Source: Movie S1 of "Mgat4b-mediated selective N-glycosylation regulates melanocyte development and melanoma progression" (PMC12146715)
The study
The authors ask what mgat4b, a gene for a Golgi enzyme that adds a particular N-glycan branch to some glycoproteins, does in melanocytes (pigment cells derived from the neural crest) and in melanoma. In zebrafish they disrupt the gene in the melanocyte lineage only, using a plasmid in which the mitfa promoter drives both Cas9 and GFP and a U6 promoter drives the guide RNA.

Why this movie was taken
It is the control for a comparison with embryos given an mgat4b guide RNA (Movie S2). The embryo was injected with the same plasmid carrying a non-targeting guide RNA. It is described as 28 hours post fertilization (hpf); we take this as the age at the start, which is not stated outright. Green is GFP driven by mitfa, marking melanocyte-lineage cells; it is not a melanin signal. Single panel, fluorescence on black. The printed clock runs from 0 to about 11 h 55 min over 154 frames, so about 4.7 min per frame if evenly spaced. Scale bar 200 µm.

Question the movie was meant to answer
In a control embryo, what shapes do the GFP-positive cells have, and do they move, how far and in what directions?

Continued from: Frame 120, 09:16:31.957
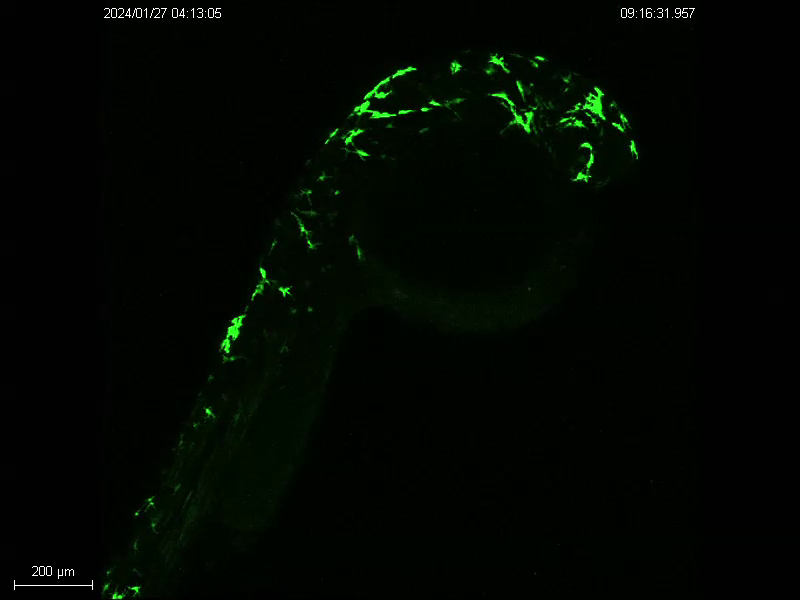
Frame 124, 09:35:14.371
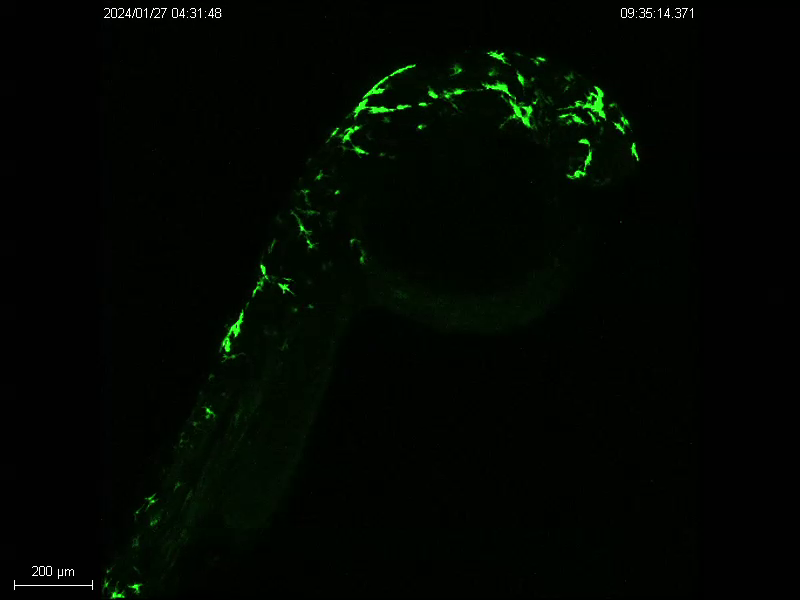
The control pigment lineage aligns further into strands, now almost joining the forward row to the patch behind the eye. From about 9 h 26 min a thin thread spans the gap and becomes clearer by 9 h 35 min, probably as row and patch cells extend fine protrusions toward each other. Both groups also shift dorsally by roughly 10–25 µm, more than the eye hook does, so tissue movement or a change in depth may help reveal the link, and contact is unproven.

The dorsal arc's tip stops advancing while its beaded outline smooths and thins, as if its cells stretch along a shared path without moving on.

On the trunk, the brightest cell mass thins within minutes into a tapered, headward-pointing form, its rear still anchored. The branched ventral cell puts a second arm toward its dorsal neighbour, beside the faint arch that already spans the gap. Along the yolk, leader and follower become more distinct, the leader shortening with only slight ventral advance.

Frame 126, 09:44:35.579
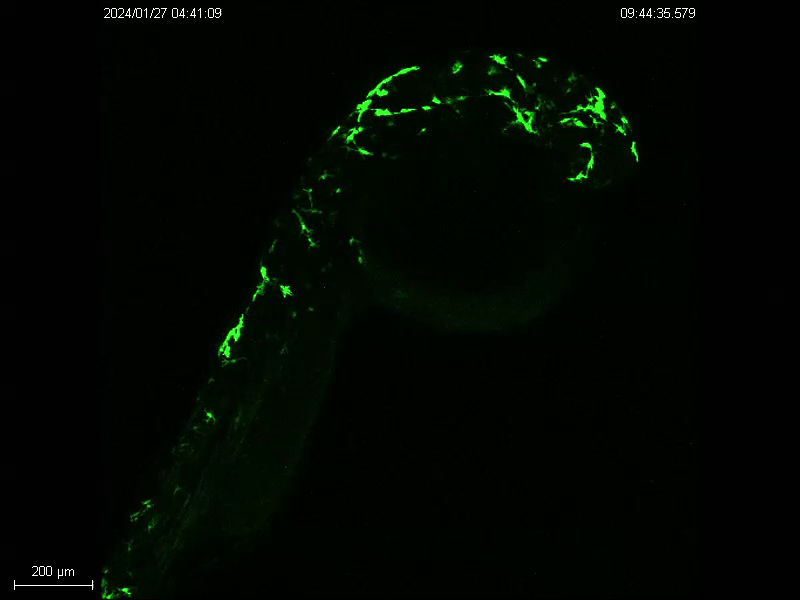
The control pigment lineage keeps its strands but trims and shifts parts of them, with little net migration. The thread between the forward row and the patch behind the eye dims but can still be followed for these nine minutes, while a broad cell along it shrinks to a small body with a thin tail. This fits cells stretching along a shared line, but contact is still unproven. The patch itself slips ventrally by roughly 10 µm in two similar steps and the row follows by about as much, reversing the earlier dorsal shift, so tissue movement again probably dominates.

The dorsal arc's tip moves headward by about 10 µm, but so do the separate cells just below it, so this is mostly a shared shift. The eye hook persists, its ventral body losing short arms and smoothing into a crosswise spindle.

On the trunk, the branched ventral cell becomes compact and withdraws its second arm, leaving only the faint arch toward its dorsal neighbour. The brightest cell broadens without leaving its site. Posterior cells shift tailward together late in the interval, consistent with body movement. The yolk pair remains stalled, the follower still bent at its dorsal end.

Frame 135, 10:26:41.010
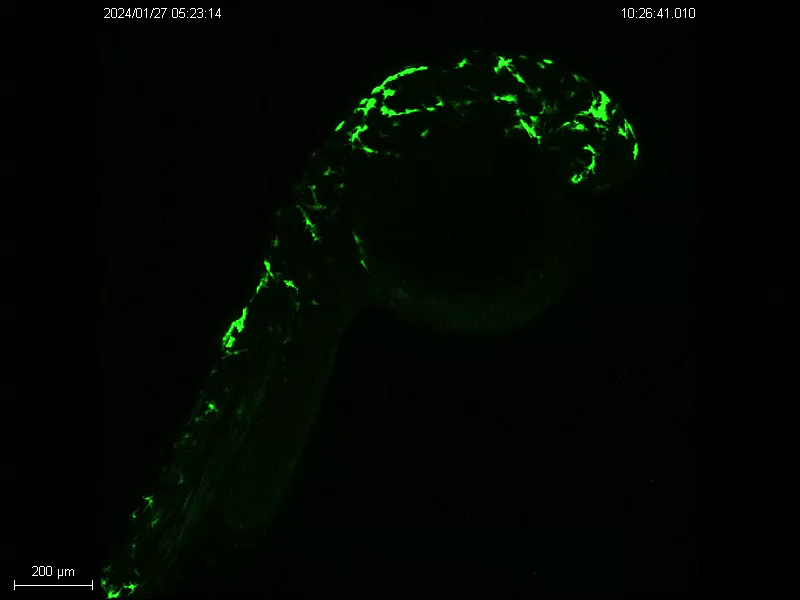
The control pigment lineage makes one clear advance, along the yolk, while links between its strands fade from view. The stalled yolk pair restarts: the leader elongates and its tip moves ventrally by roughly 10–20 µm, while the follower stretches until the two form a nearly continuous line. Trunk cells meanwhile shift headward together by about 20 µm, probably through body movement, which cannot explain the leader's opposite shift. The same movement does account for most of the dorsal arc: its tip gains about 20 µm, but the separate cells just below it gain about 16 µm.

The thread between row and patch dims to fragments by about 10 h 8 min, shows again near 10 h 22 min when the patch swings dorsally, and dims as it swings back, so depth explains its loss better than retraction. Behind the eye, the strand separates into an upper crosswise body and a lower oblique one; retraction or changing depth could do this. The eye hook persists, its ventral spindle becoming compact while short arms roughen its dorsal part. At the dorsal head margin, one compact body becomes a spindle. Near the tail, a branched group at the edge of the field brightens, partly because the shift brings more of it into view.

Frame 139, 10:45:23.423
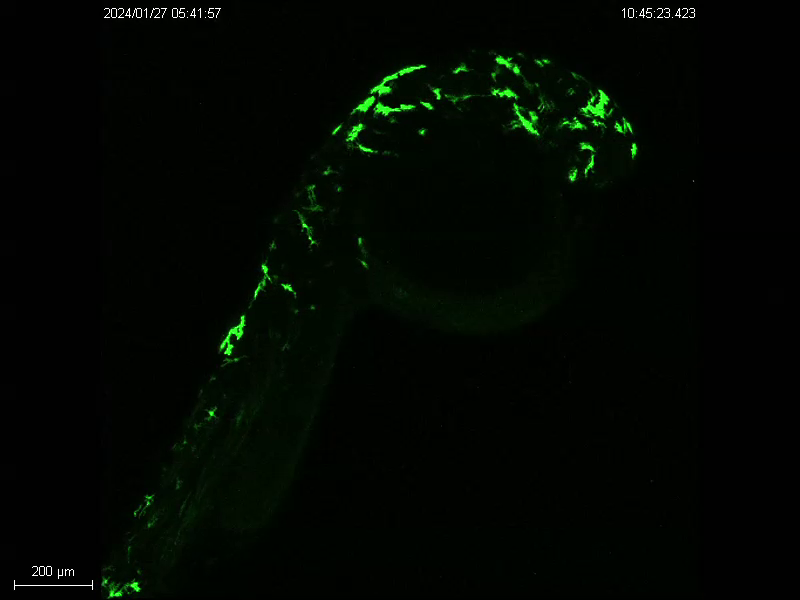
The control pigment lineage shows its strands joined again, so their separation was brief. A thin thread between the forward row and the patch behind the eye reappears within five minutes, then flickers but remains, while the patch lies about 10 µm farther dorsally. In the patch, the upper crosswise body and lower oblique one meet or overlap again by about 10 h 36 min, which supports changing depth over lasting retraction.

At the eye, the hook instead divides: its ventral body swings from crosswise to dorsoventral and a gap opens below the curved dorsal part. This suggests that the hook includes at least two cells, one of them repolarising.

Along the yolk, the follower's dorsal end draws in while the leader holds its place, and the pair separates into two short bodies, consistent with rear retraction. The dorsal arc's tip pauses. Trunk cells, including the brightest, shift tailward together by roughly 15 µm, mostly late, again pointing to body movement.

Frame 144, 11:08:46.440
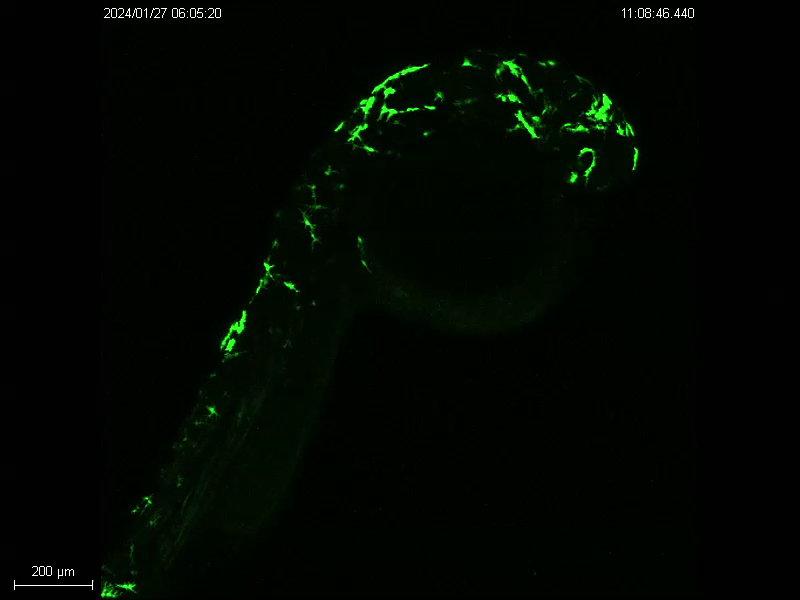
The control pigment lineage now remodels most clearly around the presumed eye, where cells lengthen along curved paths. The hook's dorsal part rounds over from about 10 h 50 min and bends its yolk-facing end ventrally, becoming an arch that partly encloses an unlabelled area. It could be following the rim of the lens or eye, but no tissue marker shows this. The ventral body nearby thickens only slightly. The cell on the anterior margin stretches ventrally by roughly 20–30 µm, as if following the same curved surface.

At the head–trunk boundary, the crosswise body draws out a thin headward arm that meets or overlaps the body ahead, and puts out two short ventral arms. Behind the eye, the patch drops by roughly 15–20 µm by 10 h 59 min, recovers, then drops again. The row–patch thread breaks up and the patch bodies separate again during this swing, so tissue movement or depth explains more than retraction.

Along the yolk, the leader lengthens ventrally by about 10 µm. The brightest trunk cell compacts in place.

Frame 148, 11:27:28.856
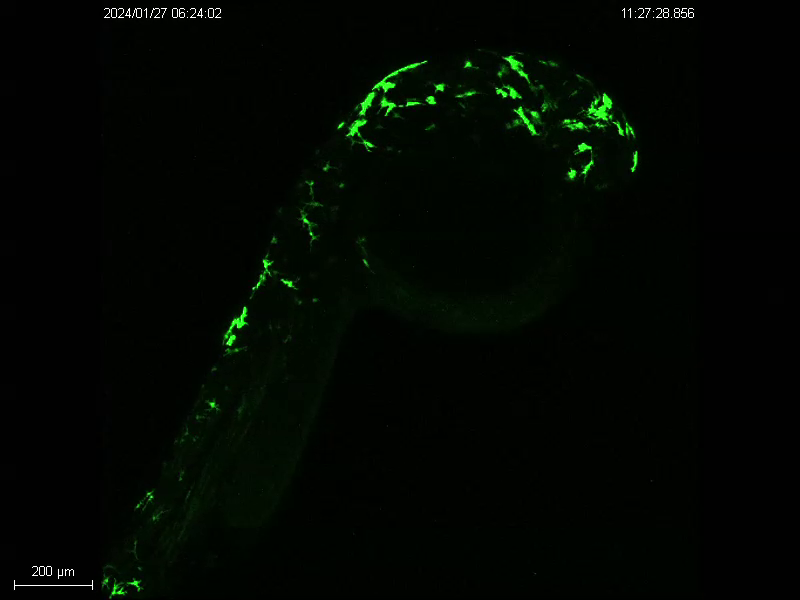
The control pigment lineage remodels an arm at the eye, while much of the motion farther back in the head again looks passive. The arch there opens: from about 11 h 13 min its yolk-facing limb stops curving ventrally and points outward instead, about as long as before, so the near-enclosure was temporary and does not establish a lasting wrap around the lens or eye rim. In the last frame, at 11 h 27 min, the dorsal end looks thick and short-armed above a thin process, but the head jerks dorsally just then, so gathering of the cell body cannot be told from movement during the scan.

The patch behind the eye swings dorsally by roughly 15 µm, back, and dorsally again. Forward row cells brighten with each dorsal swing and dim between, supporting changing depth rather than changing GFP production.

At the head–trunk boundary, the thin headward arm now ends in a compact body, while the dorsal arc's tip holds still. The yolk leader does not advance, and its follower dims. Trunk cells shift headward together by roughly 10–15 µm, probably through body movement.

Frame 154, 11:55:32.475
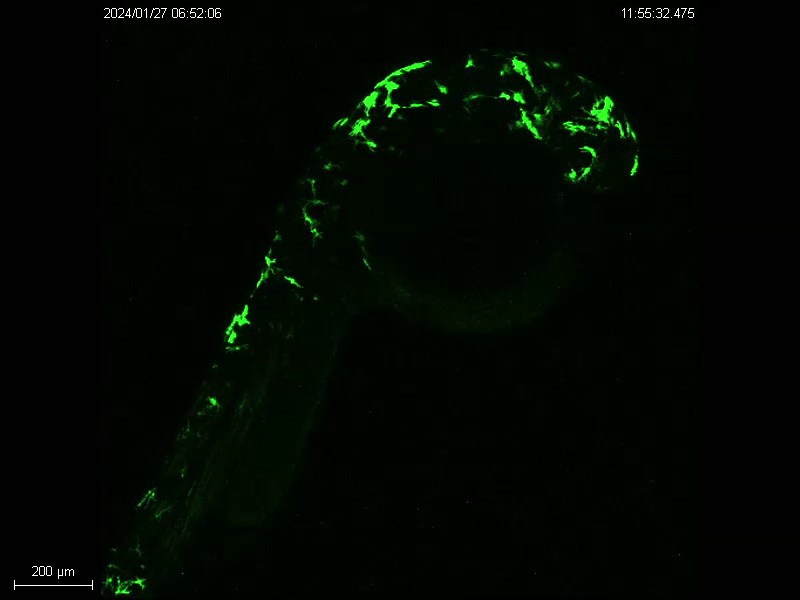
The control pigment lineage ends the movie still remodelling near the eye, while strands farther back come and go with tissue movement. At the eye, the dorsal end is slender again by about 11 h 32 min, and the curved process lengthens toward the ventral body to form a smooth hook by 11 h 41 min. This fits cells extending again along a curved surface, and makes the hook a recurring shape.

A thin, bowed thread spans forward row and patch most clearly near 11 h 51 min, during a dorsal swing of the patch, and has dimmed by the end, so depth probably reveals it more than regrowth makes it. At the head–trunk boundary, the broken headward arm becomes continuous by 11 h 41 min, distinct from the compact body above, while the dorsal arc's tip gains about 10–15 µm, much of it shared by its neighbours. The yolk leader elongates along the yolk with little net advance, and the brightest trunk cell stays at its site.

Over twelve hours, these control cells were mostly elongated or branched and protruded constantly, but net travel was limited to tens of micrometres: headward along the dorsal arc, where body movement supplied much of the gain, ventral along the yolk, and without one common direction.

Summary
Neural-crest-derived pigment cells, reported by mitfa-driven GFP, spread from clusters by extending protrusions, repolarising and sometimes moving the body. With a non-targeting guide, mgat4b should be intact, so this is baseline behaviour; its glycans and adhesion molecules are not visible here.

At 0 h, bright cells sat mainly in the head and at the head–trunk boundary. By about 50 min they were visibly protruding. Between 3 and 5 h the boundary cluster opened into separate bodies and a dorsal arc, and cells lined the presumed eye. From about 5.5 h a slender cell left a fainter body on the yolk border and slid ventrally by about 50 µm by 7 h 05 min, then reached a weaker cell ahead. Between 7.5 and 8.5 h the dorsal arc's tip advanced while its neighbours held still. After about 8 h 50 min the trunk and boundary shifted headward together by roughly 35–50 µm, and the head swung by 10–20 µm between frames; threads between strands appeared and faded with these swings, while a hook at the eye formed, opened and re-formed. A branched group of labelled cells grew bright at the tail edge of the field, through new expression, GFP accumulation, movement or being carried into view.

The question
The movie answers this partly. Shapes are clear: cells are spindle-like, branched or compact, and individual cells switch between these forms (0, 5 h 09 min, 7 h 38 min, 11 h 55 min). They do move, without one common direction. The dorsal arc's tip gained about 95 µm headward between 7 h 38 min and the end, but separate cells just below it gained about 50–60 µm and trunk cells about 40–50 µm, so only about a third or somewhat more is its own advance, and it may not be one cell. Yolk cells moved ventrally by tens of micrometres, later against the headward shift of the trunk; the brightest trunk mass kept its site within the tissue. Tracks per cell are uncertain because cells overlap, change depth and share embryo movements, and one embryo cannot show variability.

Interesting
First, the dorsal arc lengthened as a beaded file along the dorsal edge, by roughly 35 µm relative to its neighbours. Its cells may follow a leader or a shared tissue path. I am moderately sure of this smaller advance, unsure of its mechanism. Nuclear and membrane markers with tissue-drift correction, then ablation of the tip cell, would test this.

Second, the brightest trunk mass kept its site while changing its outline, and its labelled area grew about fourfold and became multi-lobed by the end. It could be a spread cell, a dividing precursor or several accumulating cells, and brighter GFP alone would enlarge it somewhat. I am confident it stayed, unsure of its identity. Photoconversion, a nuclear marker and later pigment-cell markers would distinguish these.

Third, cells at the presumed eye repeatedly formed a crescent or hook (7 h 38 min, 9 h 45 min, 11 h 55 min), despite dividing or opening between. A curved tissue surface may guide them. I am confident of the recurrence, less so of guidance. Three-dimensional imaging with lens, retina and matrix markers, or local lens removal, would test it.

